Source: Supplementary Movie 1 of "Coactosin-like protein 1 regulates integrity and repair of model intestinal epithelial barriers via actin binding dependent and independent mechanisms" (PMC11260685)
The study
The authors deplete or overexpress coactosin-like protein 1 (COTL1), a small protein that binds actin filaments, in cultured human colonic epithelial cells, and test what it does in cell junctions, barrier permeability, cell migration and matrix attachment.

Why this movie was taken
It compares normal COTL1 with a mutant that cannot bind actin filaments, in living cells at a wound. DLD1 monolayers stably expressing turbo GFP-tagged COTL1 were scratched with a pipette tip, and fields along the scratch edge were filmed. Left panel: wild-type COTL1 (label COTL1 WT). Right panel: the mutant (label COTL1 R73E / K75E). Green is the tGFP-COTL1 fusion protein in both; there is no separate actin or membrane marker. Confocal fluorescence, 63x oil objective, one frame per minute for about 6 h (printed clock 00:00 to 05:59 hh:mm), median filtered. Scale bar 10 µm.

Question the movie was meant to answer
Where in the cell are wild-type COTL1 and the actin-uncoupled mutant found at the wound edge, and does their distribution change over time?

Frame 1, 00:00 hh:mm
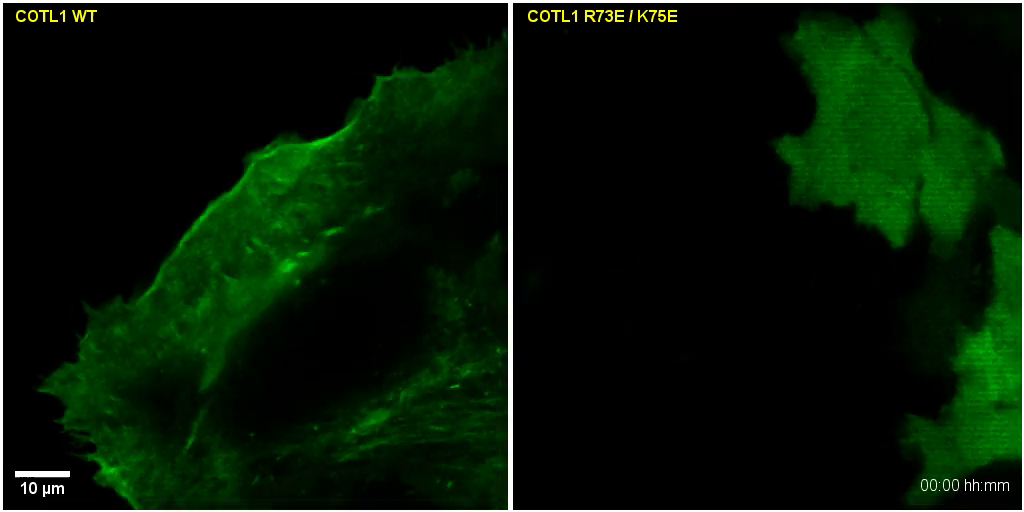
DLD1 colonic epithelial cells at a scratch have lost their neighbours on one side, and they normally respond by polarising toward the gap. In migrating epithelia generally, Arp2/3-driven branched actin pushes a thin lamellipodium forward, while bundles and arcs behind it carry myosin tension and connect to matrix adhesions. COTL1 binds actin filaments and, in other work, competes with cofilin, which could slow filament disassembly. The R73E/K75E mutant removes filament binding, so the comparison tests whether actin is what positions COTL1 at the wound edge.

Wild-type COTL1 is already concentrated on particular structures: a thin, nearly continuous rim along the free margin, small spikes, and short streaks and fibres deeper in the cells, over a weaker cytoplasmic pool. This pattern suggests binding to cortical and bundled actin, though no actin marker confirms it. The large dark area behind the margin is probably a nucleus or thick cell body outside the focal plane, or a poorly expressing cell.

The mutant instead fills its cells almost evenly, with no rim even at ragged free edges, as expected of a freely diffusing protein. Neighbouring cells meet at a dark seam without junctional enrichment, and a much dimmer cell between them probably expresses less. One frame cannot yet show which edges are advancing.

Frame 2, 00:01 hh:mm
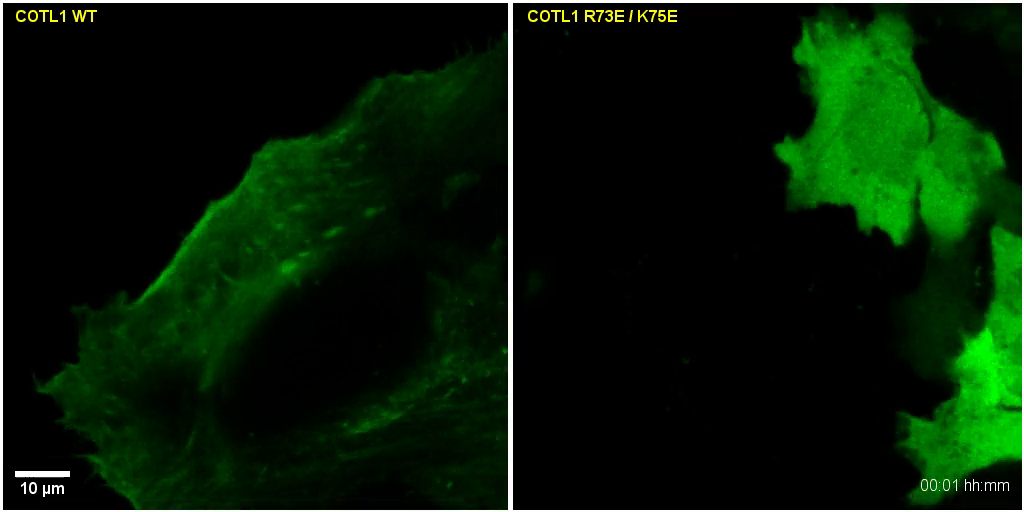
Wild-type COTL1 at the free margin is already being redistributed within a minute. The rim has weakened along the upper margin, where small folds and spikes have flattened, but it stays strong along the straight stretch below, and the margin has barely moved. Lamellipodial actin typically turns over in tens of seconds to minutes, so COTL1 could be leaving the rim locally as filaments disassemble there. A small focus shift could also contribute, since short streaks and fine fibres roughly parallel to the margin are now clearer inside the cell. One interval cannot separate these.

The mutant cells keep almost the same outlines but look brighter throughout. New synthesis could not do this in a minute, so the change is probably in focus or detection. Even at this higher signal the mutant forms no rim or fibres, which strengthens the case for diffuse protein. Small dark spots are probably organelles excluding it, and the brightest patch is probably thicker cytoplasm.

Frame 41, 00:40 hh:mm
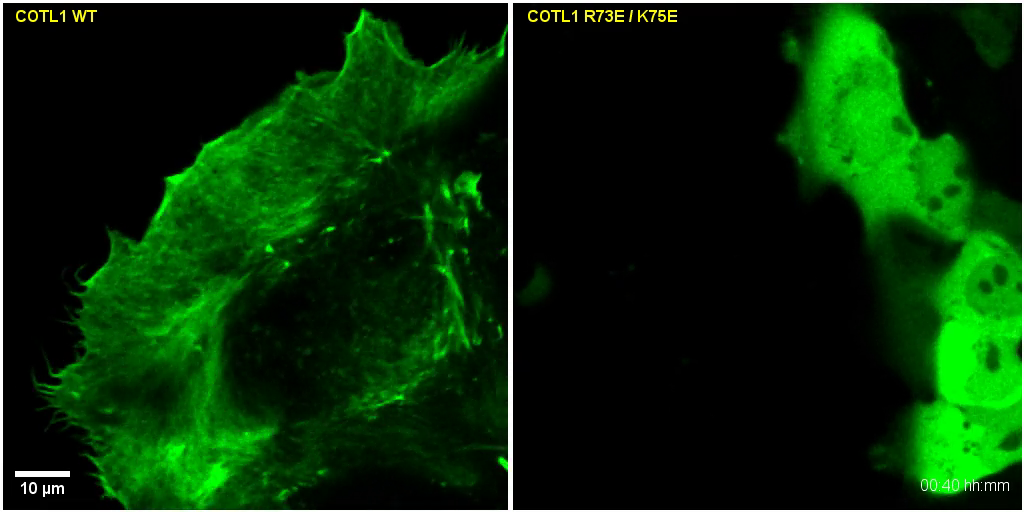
The wild-type cell is now pushing into the wound, and COTL1 stays with its advancing margin. The upper and middle margin has moved forward roughly 5-10 µm, most of it by about 30 min and more at a pointed protrusion, while the lower tip has held its place with fine, hair-like spikes. Behind the thin rim, COTL1 marks a dense fibre mesh and a thick bundle beside the dark central region. In the last minutes it also marks bundles along the rear of that region and fibres converging on a small bright node, probably contractile actin. From about 33 min the whole cell brightens and dims by up to 1.8-fold from one minute to the next, which points to focus flicker, so the brightness of one frame should not be read as filament assembly or COTL1 recruitment.

The mutant remains diffuse and its cells gain little ground, their nuclei shifting only about 2-5 µm. Their ragged lower margin became a smooth concave arc by 8 min, perhaps through retraction or cortical tension, though this plane now cuts through nuclei and may miss thin basal protrusions. The mutant also enters nuclei, where the larger dark spots are probably nucleoli, not the cytoplasmic organelles suggested earlier for the dark spots.

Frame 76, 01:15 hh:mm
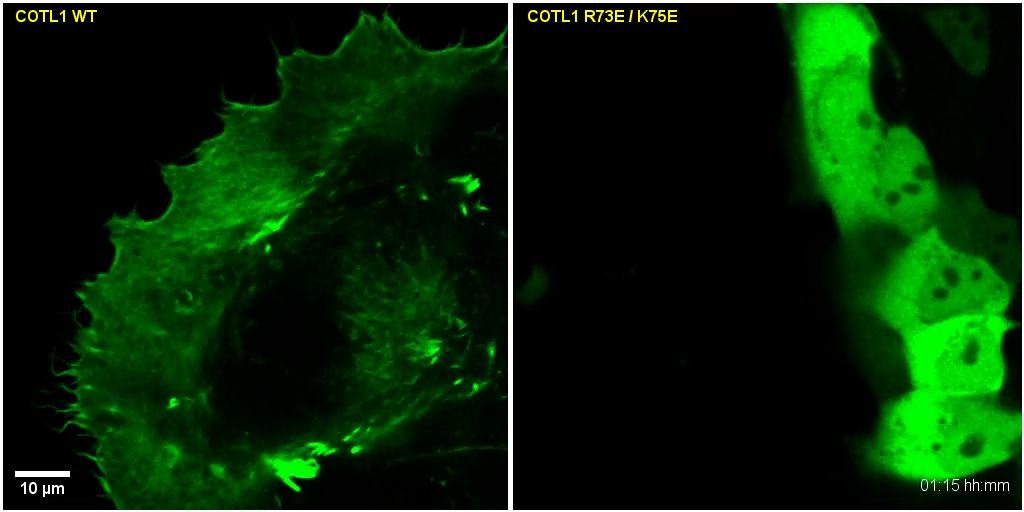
The wild-type cell stops gaining ground after a last surge, in which thin ruffles carry parts of the upper margin forward about 3-5 µm by about 00:48. The front then becomes deeply scalloped, with concave arcs strung between pointed spikes. In other cells this shape arises when actomyosin tension pulls the margin in between adhesion sites, so tension probably now balances protrusion here. COTL1 still lines the upper arcs and spikes in a thin rim. Deeper in, the converging node was short-lived and is gone by 00:42. The lower part of the thick bundle beside the dark region fades after about 58 min, while its upper part stays bright to 01:15 and short COTL1-rich streaks come and go toward the rear. These shifts fit bundles being remodelled, though focus still flickers from frame to frame.

The mutant cells, which earlier gained little ground, now move together: their nuclei shift about 4-8 µm toward the wound while nearby debris stays still. Small ruffle-like protrusions flicker at the lowest cell's edge, so these cells can still protrude. Their brief brightness may reflect folded cytoplasm, because the mutant still forms no lasting rim or fibres.

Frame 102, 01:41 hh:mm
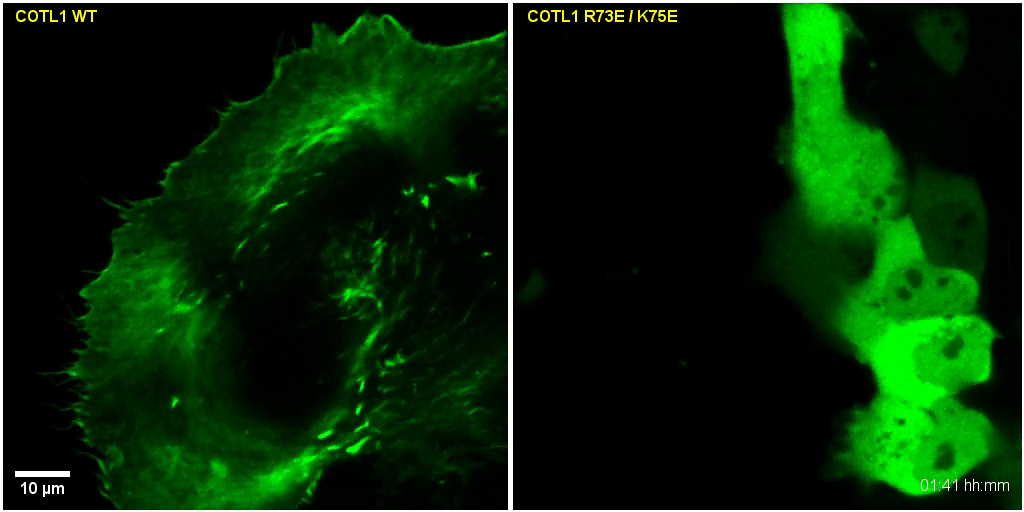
The wild-type cell is mainly reorganising its interior rather than advancing. Its spike tips hold their positions while the margin between several of them fills forward by a few micrometres, so the scallops become shallower, as if protrusion were locally overcoming tension. COTL1 still marks the rim and spikes. Behind them, mainly after 01:32, it brightens on bundles parallel to the front and on streaks along the rear of the dark central region. These resemble contractile arcs assembling or gathering around the cell body, though a focus shift could add to this.

The mutant cells keep migrating: nuclei move another 3-7 µm toward the wound past stationary debris. The dim cell changes most, spreading its front about 10-15 µm, mostly after 01:24, while withdrawing from beside its lower neighbours. Curled ruffles come and go on the lowest cell. Cells expressing the mutant can therefore protrude without visibly concentrating it at their edges, although a faint rim could be missed in the dim cell.

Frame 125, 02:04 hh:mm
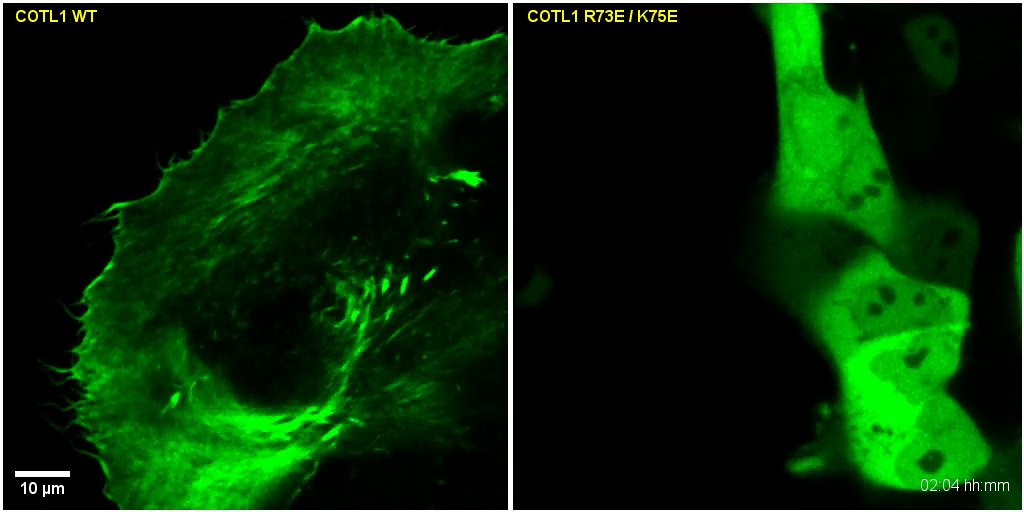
The wild-type cell is reinforcing the actin scaffold behind its cell body while its front stays nearly in place. COTL1-rich streaks along the rear of the dark region give way to longer bundles, and after about 01:56 these form a bright arc around its lower side. Bundles nearer the front break into finer, spread-out fibres. The dark region's wound-facing border shifts roughly 5 µm forward, so rear contraction may be helping to move the cell body, though myosin is not shown and a focus change could contribute. The rim persists.

The mutant cells advance unevenly: two middle nuclei shift about 5-7 µm, the lowest only about 2 µm. The lowest cell sends finger-like protrusions ahead from about 01:45, probably ruffles curling through the focal plane. A persistent bright line now marks the contact between two middle cells, qualifying the earlier view of dark seams. Overlapping or thicker cytoplasm is the likeliest cause, but actin-independent junctional retention remains possible.

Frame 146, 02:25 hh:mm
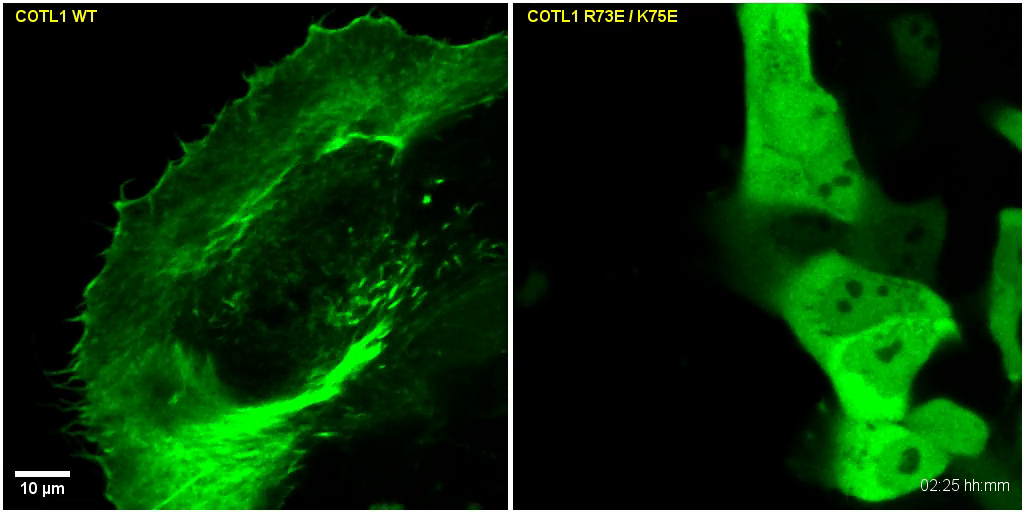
The wild-type cell is consolidating actin around its cell body while its front holds. COTL1-rich rear streaks and bundles gather into a thick, nearly continuous arc along the lower rear side, while shorter streaks scatter above it. By 02:25 bundles also border much of the wound-facing side. This suggests a contractile cage that could hold or push the nucleus, but the upper cap flares at 02:18, dims at 02:22 and returns, so that part is labile or sensitive to focus. The thin COTL1 rim persists, with spikes still being remodelled.

The mutant cells translocate as whole bodies: nuclei shift about 4-6 µm toward the wound, including the previously slow lowest one, and several rear edges follow. The lowest cell's fingers disappear by 02:14, and its contact with the cell above narrows to a neck, probably under tension. The bright contact line travels with its two cells and ends in a sharpened rear tip, which fits overlapping or compressed cytoplasm, though junctional retention remains possible. Elsewhere the mutant stays diffuse.

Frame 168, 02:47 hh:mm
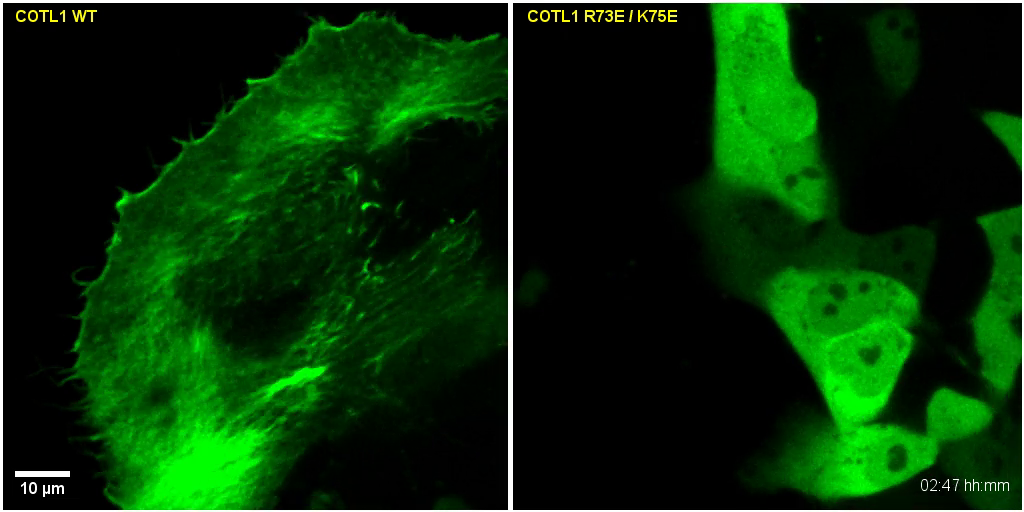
The wild-type cell is repeatedly taking down and rebuilding the actin scaffold around its cell body, so the "consolidation" I described at 02:25 was only one phase. The thick COTL1-rich rear arc breaks into streaks by 02:29, a bundle re-forms along the rear at 02:33, and a curved bundle returns below the dark region at 02:40. This splays into strands at 02:43 and leaves a short remnant by 02:47, when the lamella near the lower tip has become the brightest part of the cell. COTL1 probably follows bundles as they assemble and come apart, perhaps under pulses of contraction, though focus shifts may exaggerate this. The rim outlasts these changes along the upper front, with its spikes still flexing and no net advance.

The mutant cells keep migrating, unevenly: an upper nucleus moves about 6 µm, the lower ones about 2-3 µm. After about 02:40 the lowest cell spreads a broad front roughly 15 µm into the wound. Its mutant signal fades gradually outward without a rim, as expected of diffusible protein in a thinning lamella. The middle cells' pointed rear tip withdraws and by 02:47 leaves a thin strand reaching back to the followers, probably a retraction fibre from incomplete adhesion release.

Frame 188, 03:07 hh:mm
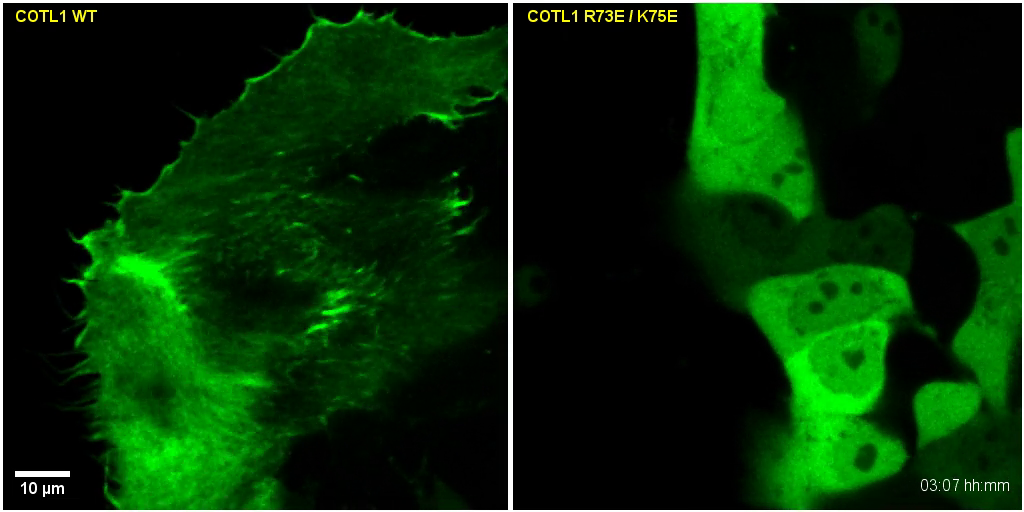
The wild-type cell is concentrating its COTL1-rich actin to one side of its cell body, toward the lower front. The bright mass near the lower tip gathers inward by 02:57 and spreads upward as a fibrous band by about 03:00-03:02. At 03:03 a small COTL1-rimmed lobe pushes about 5 µm out of the margin just above this band, leaving a notch, and a dense focus condenses behind the notch by 03:07. This suggests local contraction gathering filaments next to a local protrusion, with COTL1 marking both. The sharp border between bright and dim lamella also allows a second, overlapping cell, and focus may contribute. The lower margin stays almost still between its long spikes, drawing back by no more than about 1.5 µm. Rear bundles dissolve into short, bright streaks, perhaps fibre ends at adhesions. The rim persists along the upper front.

In the mutant, the lowest cell's body catches up with its lamella: its nucleus moves about 6 µm while the front gains nothing clear. Its narrow neck with the cell above becomes a broad contact by 02:57, so that tension was temporary or misread. Behind it, a paler follower that had been attached to its rear pulls away by about 03:07. The thin strand from the middle cell to the followers is still there. The mutant still gathers at no leading edge.

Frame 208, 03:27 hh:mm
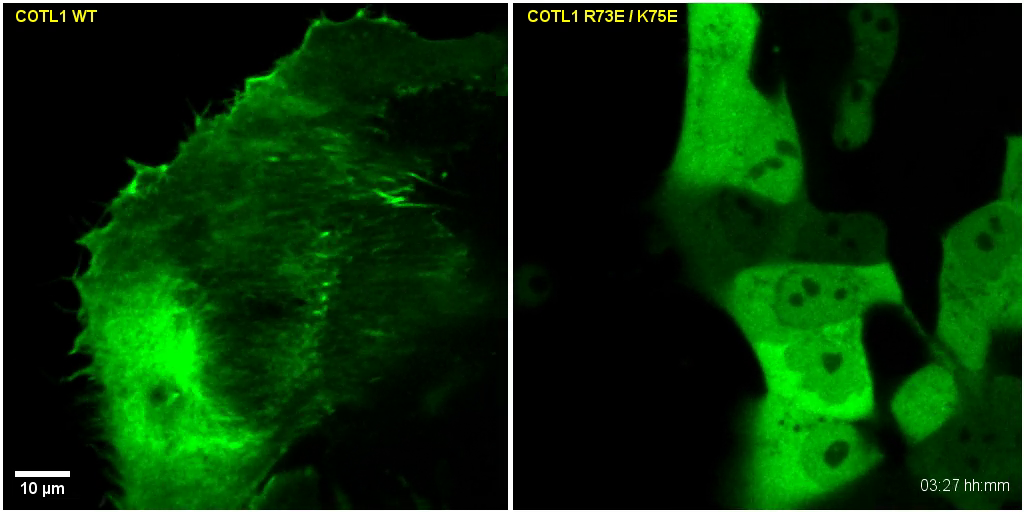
The wild-type cell takes apart the dense focus at its notched margin and resumes local protrusion there. The COTL1-rich band is still compact at 03:14 and splays into strands by about 03:17-03:20. Its signal then broadens into a bright fibrous zone in the lower lamella, while the neighbouring margin fills forward by up to about 3 µm with short, crowded spikes. This fits local contraction relaxing, with COTL1 redistributing onto finer filaments. The notch was therefore transient, though an overlapping cell or focus change is still possible for the bright zone. The rear streaks disperse into a row of small puncta and thin front-to-rear fibres, probably remodelled bundle ends. The rim persists along the upper front; lower down, the lamella behind it is now brighter.

The mutant cells keep moving as a group, their nuclei advancing about 3-5 µm. The follower cell closes part of the gap and rounds up its rear tip, while the thin strand still bridges the gap behind the middle cell, probably a retraction tether. Farther back, an isolated dim body appears to lengthen, but a brighter lobe with dark spots of its own has come into view at its end since about 03:10. These could be two small cells, or parts of a nucleus in a very faint, flat cell. The mutant still marks no leading edge, even on the dim front's brief protrusion around 03:20-03:24.

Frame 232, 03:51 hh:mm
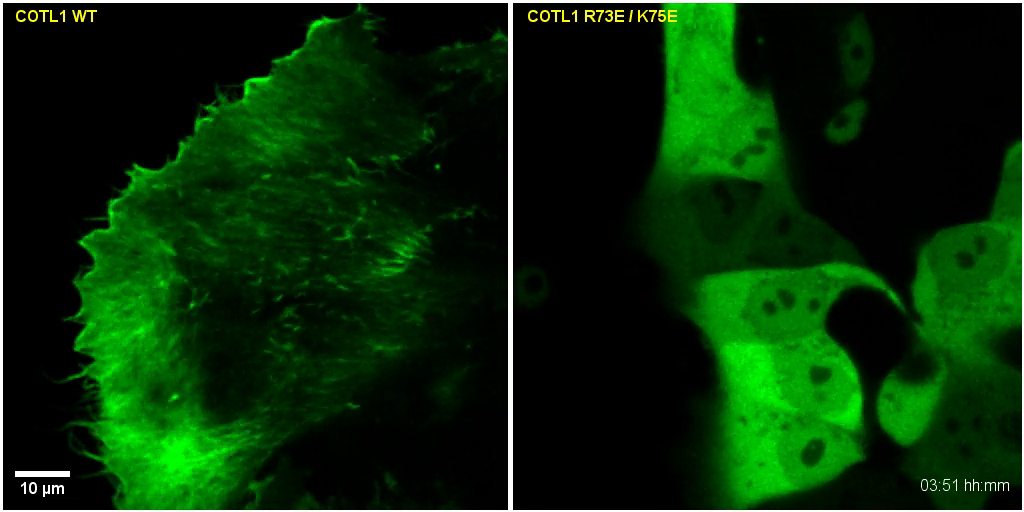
The wild-type cell is spreading its COTL1-rich actin more evenly through the lower lamella while the front holds. The dense zone peaks around 03:31, frays into strands, and re-forms as a weaker arc along the wound-facing side of the dark region at 03:43-03:47. By 03:51 it is an even mesh, with a bright patch left near the lower tip. The rear puncta briefly converge at 03:31, then scatter, and short streaks cluster further back. Probably bundles are contracting and coming apart in turn, though focus may contribute. Scallops deepen again as tension regains ground; a COTL1 rim still stands out along the upper front.

The mutant cells keep moving, most nuclei by 3-5 µm and the dim rear one by about 8 µm, its rounded rear drawn into a taper. The gap behind them acquires smooth concave borders, and the thin tether gives way to a thicker curved process, suggesting tension between attached cells. The two lobes of the isolated dim body narrow to a thin waist by 03:43, so they are pulling apart or leaving the focal plane between them. The mutant remains diffuse.

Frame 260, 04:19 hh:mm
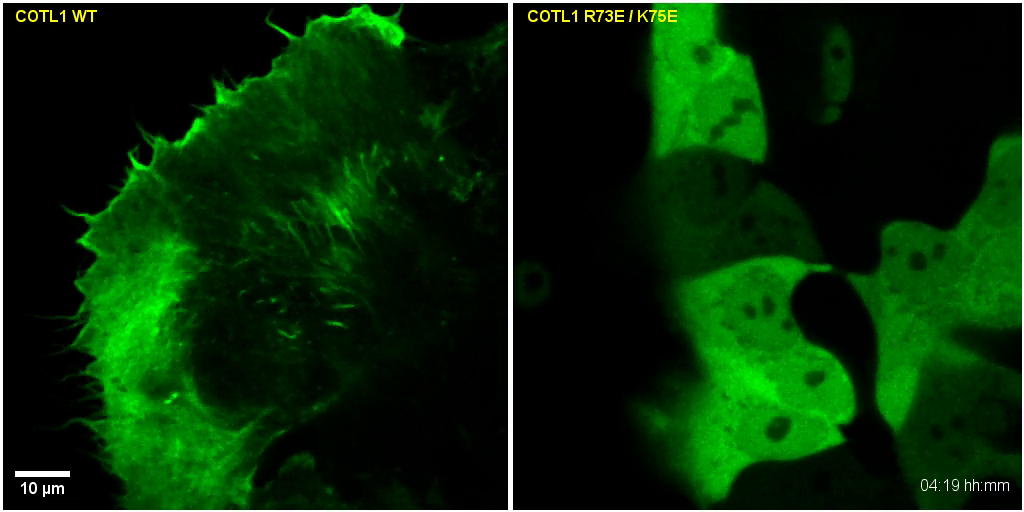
The wild-type cell again gathers COTL1-rich actin toward its wound-facing side without clear net advance. Bright streaks edge the dark region at 03:56, a dense arc curves below its front by 04:05, and this broadens upward into a thick lamellar zone by 04:19. Bundles across the rear brighten around 04:05-04:10, then break into sparse streaks, leaving the dark region rounder and sharply outlined. Probably rear bundles are disassembling while COTL1 binds the lamellar network, though a focus change could dim the rear. The front is strongly scalloped, with longer spikes, and COTL1 still marks its rim.

The mutant cells move unevenly. The lowest cell's nucleus advances about 7 µm, and by 04:19 a diffuse front extends roughly 15 µm ahead, still without a rim. A right-hand follower nucleus moves about 8 µm, and the small hole below it closes by 04:14, probably as neighbouring cells spread together. Across the larger gap, the middle cell's process thins to a strand as the groups pull apart, suggesting a stretched tether.

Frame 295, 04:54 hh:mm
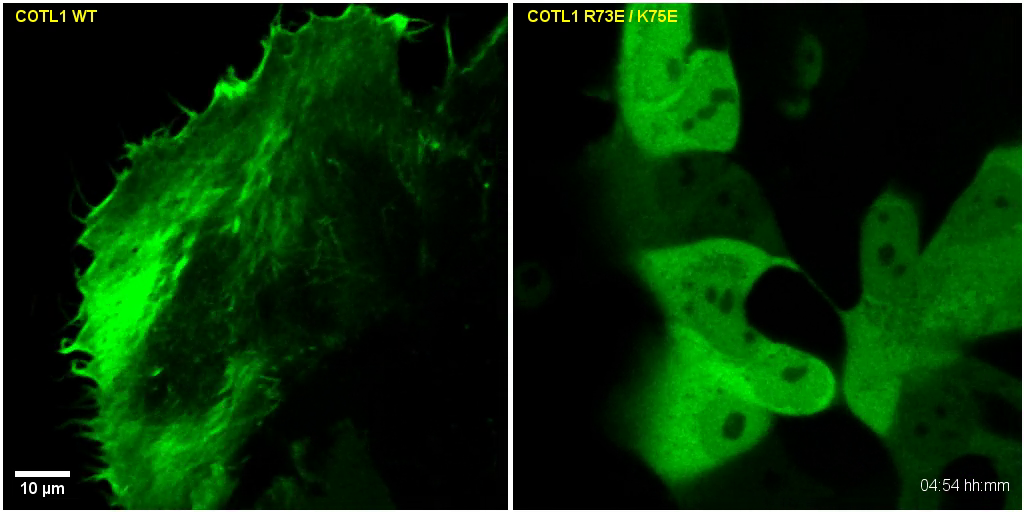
The wild-type cell is gathering its COTL1-rich actin into a dense band behind the wound margin. The broad lamellar zone concentrates toward the lower front by 04:36, sprouts a strand toward the upper margin at 04:48, and by 04:54 is an oblique fibrous band with a sharp inner border. The dark region stretches alongside it and the rear streaks fade. Lamellar actin is probably compacted and aligned by contraction, with COTL1 following, though focus may contribute. At the upper rear, a gap opens from about 04:42, crossed by spikes resembling retraction fibres, so the cell may be pulling free there. The COTL1 rim persists with little net advance.

The mutant cells advance together, nuclei moving about 4-8 µm. The lowest cell's body again catches up with its front while its pointed rear withdraws, and the tether across the gap lengthens into a thin strand. The rim-like line around the middle cell's rounded rear is probably thin cytoplasm around a dimmer nucleus, not cortical enrichment.

